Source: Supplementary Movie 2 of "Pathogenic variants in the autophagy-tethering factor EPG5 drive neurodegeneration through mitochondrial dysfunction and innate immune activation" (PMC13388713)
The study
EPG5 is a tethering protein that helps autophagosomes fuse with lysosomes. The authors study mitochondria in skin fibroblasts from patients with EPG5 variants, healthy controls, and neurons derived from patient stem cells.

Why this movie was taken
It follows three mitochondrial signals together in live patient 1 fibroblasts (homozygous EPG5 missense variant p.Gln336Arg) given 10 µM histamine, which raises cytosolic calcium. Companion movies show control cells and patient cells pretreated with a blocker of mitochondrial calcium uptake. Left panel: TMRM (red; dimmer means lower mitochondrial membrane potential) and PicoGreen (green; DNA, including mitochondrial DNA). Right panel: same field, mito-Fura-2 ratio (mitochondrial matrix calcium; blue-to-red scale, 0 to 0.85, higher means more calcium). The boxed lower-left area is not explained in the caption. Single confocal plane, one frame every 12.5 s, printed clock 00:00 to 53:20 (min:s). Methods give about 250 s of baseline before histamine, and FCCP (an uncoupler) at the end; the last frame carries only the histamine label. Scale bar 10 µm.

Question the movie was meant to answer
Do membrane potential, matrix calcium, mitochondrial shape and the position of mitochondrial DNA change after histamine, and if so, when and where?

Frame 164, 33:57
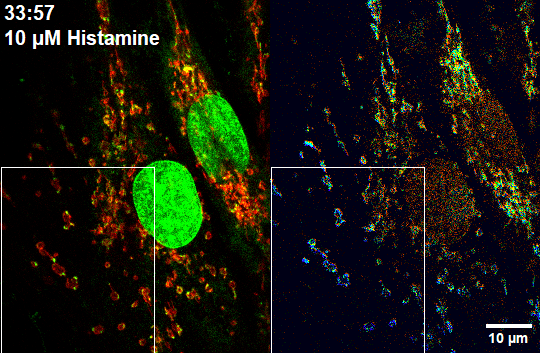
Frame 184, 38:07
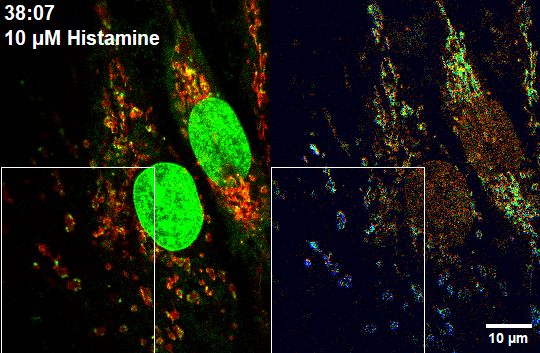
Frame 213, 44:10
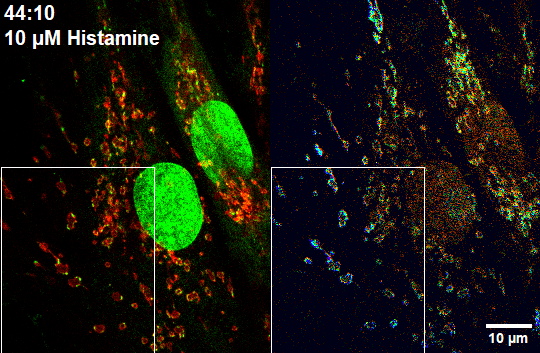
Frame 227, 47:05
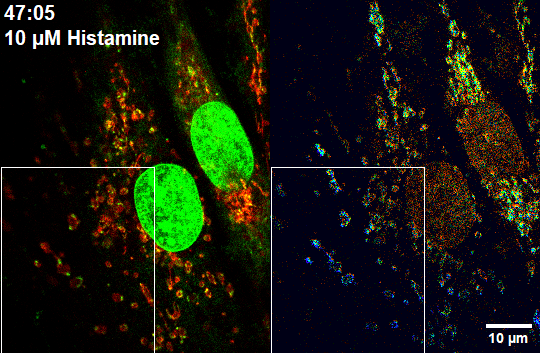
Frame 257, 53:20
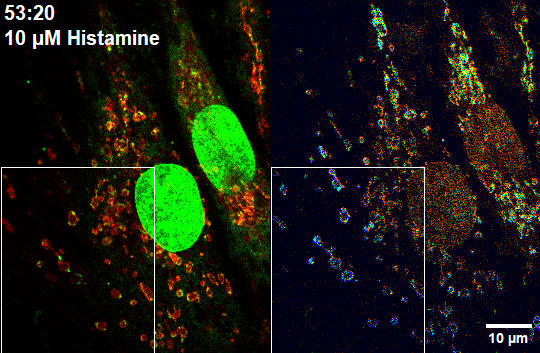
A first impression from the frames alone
The late loss of charge may start at the cell tip and advance toward the nucleus. Seen: by about 35:00-38:07 the tip end of this bundle is only a dim, diffuse TMRM haze, while the part next to the nucleus is bright and crowded. By 44:10-53:20 the near part has also weakened. Mito-Fura-2 pixels still mark the bundle, including toward the tip. My notes dated this loss from about 38:45 and treated the bundle as one unit; the sheets suggest an ordered spread over several minutes. Inference: depolarisation could pass between neighbours through ROS, local calcium or falling substrate supply, and TMRM released at the tip could briefly brighten mitochondria nearer the nucleus. Known: ROS-dependent depolarisation waves occur in cardiac cells. Tilt of the tip or mitochondria withdrawing from it could give part of the pattern.

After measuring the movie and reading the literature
Mitochondria lose charge in blocks, outer ones first
In one movie of patient skin cells, late after histamine, mitochondria in the outer part of three of five measured bundles lost their electrical charge before, or without, those nearer the nucleus, and in the best-measured bundle this went block by block rather than as a smooth wave.

No intervention here tests the cause, and the Ru360 movie ends at 22:35, before the event. What follows is a count from one patient movie: outer-first loss in 3 of 5 measured bundles.

In the upper cell I measured TMRM only where mito-Fura-2 still marks mitochondria, the test the first reader proposed. The outer part lost its signal between about 32 and 36 min (frames 156-174), the block beside the nucleus at about 42 min (frames 201-207), for four masks with and without haze subtraction. Fura area was kept except for thinning at the extreme tip. Neither stated refutation is met: the loss is not simultaneous, and the tip does not lose both dyes equally. Rising diffuse red signal fits released dye.

The reading as a front does not hold. The onset map shows blocks: overall rho 0.61, but -0.15 within the outer part and 0.12 within the near part, and the mid-bundle fell before the region above it. A focus change at frames 163-164 clouds single onsets but not the gap of about 6-10 min. Brightening of neighbours by released dye is not specific.

The same order appears at the opposite pole of this cell (late/earlier ratio, outer to inner 0.47, 0.57, 0.83, 0.85) and in the upward process of the lower cell (0.19, 0.45, 0.43, then 1.01, 0.95). It does not appear in the right cell (0.88-1.26) or the bottom of the lower cell (1.01-1.30), and peripheral mitochondria in the box are mixed. So it is not a general rule.

The control does not show outer bands falling together in three cells over 45 min, but isolated bands fall (0.61, 0.77), and whole-field loss fractions do not separate the movies. The outermost Ru360 band falls to 0.41 with a changed set of mitochondria. Patient specificity is therefore untested.

Thin processes, long calcium load, laser dose or coupling between mitochondria could each explain the order; none was tested. No local jump in displayed calcium ratio was seen, on weak data.

The paper's figures that show this kind of experiment average TMRM (Figs 3d-f, 5a,b, Supp. Fig. 3) and Fig. 3g crops this movie to its box; I found no positional order in keyword searches. Depolarisation waves are known in heart cells (PMC2813265). I rate this a real pattern in one field and a new case of a known kind.

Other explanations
1. Propagating wave (ROS or other coupling). FOR: outer-to-inner order in 3 of 5 bundles. AGAINST: no monotonic order in the mapped bundle; the mid-bundle falls before y20-40, and the near block goes about 40 frames later with little internal order. Never tested by intervention. About 30%.
2. Tilt or focus. FOR: step at frames 163-164. AGAINST: Fura mask kept; y20-38 falls over frames 168-180, after the step; near block falls about 40 frames later; haze rises. As the main cause about 7%; it may shift single onsets.
3. Mitochondria withdrawing. FOR: drift before about frame 150; tip mask shrinks 53 to 35 px. AGAINST: mask elsewhere is steady. About 5%.
4. Bleaching or whole-cell dye loss. AGAINST: right cell 0.88-1.26, inner bands of lower cell 0.95-1.01. Under 5%.
5. Local phototoxicity (four excitation lines, 53 min) as cause of a true depolarisation: cannot be excluded; control bands mostly keep TMRM over 45 min, but it is one field with different cells.
6. Released tip dye brightening the near block: near block rises about 125 to 145, but left, bottom and right regions rise about 5-25% at the same step. Not specific.

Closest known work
Nearest: PMC2813265 (opened, keyword passages): model of ROS-induced ROS release reproducing depolarisation waves in guinea-pig cardiomyocytes. Same: ordered spatial loss of potential. Differs: cardiac lattice, laser flash or antioxidant depletion, smooth wave. Left as new: outer-first, block-wise loss in EPG5-mutant fibroblasts after histamine (3 of 5 bundles, one movie).
PMC3981180 (opened): contiguous mitochondria synchronise brief potential drops, OPA1-dependent. Same: block synchrony. Differs: transient, seconds.
PMC9647522 (opened): calcium-induced, CSA-sensitive depolarisation without high-conductance pore. Same: potential loss without permeabilisation. No spatial order in the passages read.
PMC3150422 (opened): agent model in which mitochondrial density and distribution affect ROS propagation; it cites Brady 2004 on a ROS-activated depolarisation wave, which I did not open.
PMC5015069 (search result only): retrograde propagation of axonal insults.
Ten searches of titles and abstracts found no outer-first case in fibroblasts.

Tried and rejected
Narrow-mask kymograph: missed tip mitochondria and mixed in drift. Tile ratios and whole-field loss maps did not discriminate between movies: tiles below 0.5 were 14% main, 13% control, 14% Ru360; pixels below 0.6 were 21%, 25% and 14%. These count against a simple patient-versus-control claim; many control loss patches lay on labels and box lines, judged by eye. Outer-to-inner bands were therefore run in all movies. General outer-first rule: rejected, 2 of 5 bundles negative. Smooth tip-to-nucleus front: rejected for the mapped bundle. Brightening of neighbours by released dye: not specific. Local calcium jump before loss: not seen.

